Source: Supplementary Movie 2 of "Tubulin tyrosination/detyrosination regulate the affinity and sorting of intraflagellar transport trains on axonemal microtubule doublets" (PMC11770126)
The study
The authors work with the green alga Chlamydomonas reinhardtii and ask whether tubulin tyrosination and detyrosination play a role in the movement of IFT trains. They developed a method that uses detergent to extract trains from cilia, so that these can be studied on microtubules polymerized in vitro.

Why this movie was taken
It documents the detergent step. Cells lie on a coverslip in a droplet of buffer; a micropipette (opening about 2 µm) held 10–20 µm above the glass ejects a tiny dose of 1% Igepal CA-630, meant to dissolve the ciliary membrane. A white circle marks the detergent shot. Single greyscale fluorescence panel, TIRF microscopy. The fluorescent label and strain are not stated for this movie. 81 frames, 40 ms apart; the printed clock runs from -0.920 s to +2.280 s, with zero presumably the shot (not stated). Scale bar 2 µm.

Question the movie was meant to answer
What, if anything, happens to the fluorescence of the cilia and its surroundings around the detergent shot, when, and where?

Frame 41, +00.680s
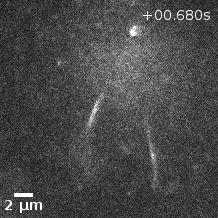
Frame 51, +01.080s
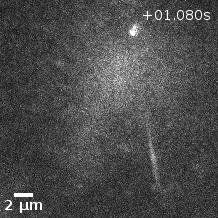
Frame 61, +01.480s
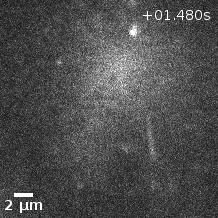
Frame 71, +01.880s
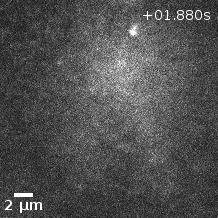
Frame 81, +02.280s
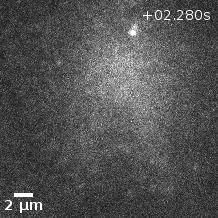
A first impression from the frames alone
Broad bands replace the shafts and stay in place instead of dispersing. Frames: a band about 3 µm wide follows each former ciliary line and is still visible at +2.28 s, about 1.4 s and 0.6 s after the shafts vanished. The earlier notes found no steady widening. Established: free GFP-sized protein spreads many µm in a second. Inference: much of the label probably remains on a structure, such as a lifted, out-of-focus axoneme, or on large, slow complexes. If so, in this cell the shot may release the cilium from the glass without releasing all its label, which matters for a method meant to extract trains.

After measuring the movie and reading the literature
Ciliary glow lingers as a blurred band
In one cell, detergent turns the sharp fluorescent line of both cilia (2 of 2) into a blurred band about 3 µm wide that is still there 0.6-1.4 s later, fading on one side (1 of 2); one burst of small, fast-diffusing molecules fits neither band, but the movie cannot tell slow debris, continued release or a lifted cilium apart.

The test that would decide this, focusing above the glass after the shot or adding an axonemal colour, cannot be run on these data. What follows is therefore a description of one cell with a ranked guess at the cause.

Both cilia of this Chlamydomonas cell lie along the glass as sharp lines until detergent arrives. Fig. S6D shows the same cell and calls the label 'Membrane'; that it is FMG1B-mNeonGreen is my guess from the strain list. The lines end progressively, mainly from the tip, and a blurred band takes their place on 2 of 2 cilia. In the middle segments sigma jumps from 0.2 µm to about 1.1-1.6 µm and then changes little; the bands last to the final frame. The left loses 47% of its contrast while its flanks rise; the right does not fade in 0.6 s. Near the tips, fits widen and the right band sits about 1 µm off the old line. 'Stay in place instead of dispersing' is thus half right.

The constant width proves little: injected lines diffusing at 3 µm²/s gave almost no width slope. Whole-profile fits say more. A single release of GFP-sized molecules (D of 10 µm²/s or more) is far worse than slow or static models in all three segments. Beyond that they disagree: left favours continuing supply of fast label, distal left a slow release at about 1 µm²/s, right a static shape. No model fits to noise.

The light budget argues against simple readings, mine included. The bands carry about 1.5-2 times the shaft's light, and total signal rises far beyond shaft content, having begun before the shot. Release from, or lifting out of, an evanescent field should dim the label. Focus and display scaling are not to blame.

No other movie clearly matches (0 of 5). FMG1b fog mostly fades within 0.3-0.8 s at 2 of 3 lines, with a faint remainder at one. RSP3 shafts vanish without a visible band at 4 of 4 lines. IFT46 movies show puncta. Labels, doses and display scales differ, so these are weak controls.

I favour slow membrane debris (about 45%) over sustained release (25%), a lifted labelled cilium (20%) and an optical effect alone (10%). The worry about extracting trains does not follow: a membrane label says little about trains, and the paper shows trains both landing and staying on parent axonemes.

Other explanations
(1) Continued supply of fast label from the line, about 25%. For: best fit on the left (2781 at D=30); flanks keep rising. Against: worse than D=1 release on distal left (1989 v 1819) and than static on the right (1112 v 1010); no sharp source line remains. (2) Lifted, out-of-focus cilium or axoneme still labelled, about 20%. For: immediate broadening, static shape best on the right (1 of 2); RSP3 shafts vanish whole in Movie 6, so axonemes may come off the glass in this assay, though loss of the spokes was not excluded. Against: a membrane label should go with the membrane; lifting in TIRF should dim it, yet light rises; no band at 4 of 4 RSP3 lines; width shows no clean base-to-tip trend. (3) Optical effect (scatter, label brightening, general glow), about 10% alone, likely a contributor: total signal rises far beyond shaft content and rose before the shot. Focus shift and display scaling are rejected.

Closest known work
Nearest: PMC11770126 (opened, source): same cell in Fig. S6D; reports that the label is lost and how fast; it does not describe the band that follows. What is left as new is only a measurement: a lingering band on 2 of 2 cilia that one fast release does not explain. PMC12021028 (opened, passages): FMG1B, main ciliary coat protein, solubilised in bulk with 0.1% Igepal; no live dispersal. PMC3679542 (opened, passages): FMG1-B carried by IFT and adhesion to glass; no detergent release. PMC3554728 (search listing only): flagella shed membrane vesicles; no detergent. Five searches listed no live measurement of label dispersal after local detergent.

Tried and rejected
Width slope as a diffusion test: too weak, injected D=3 and above not recovered. Narrower windows and quadratic background: unstable, with apparent D from -0.6 to 4.1 across segments. Texture persistence: early-late correlation 0.61 in the band v 0.42 in plain background, not decisive. Width against position at matched time after loss, for hinge-like lifting: no clean trend. Focus drift, display non-linearity and clipping: not the cause. First script failed on array shape and was rerun. Not run: refocusing or second colour (no data); numerical band fits in Movies 3 and 10.

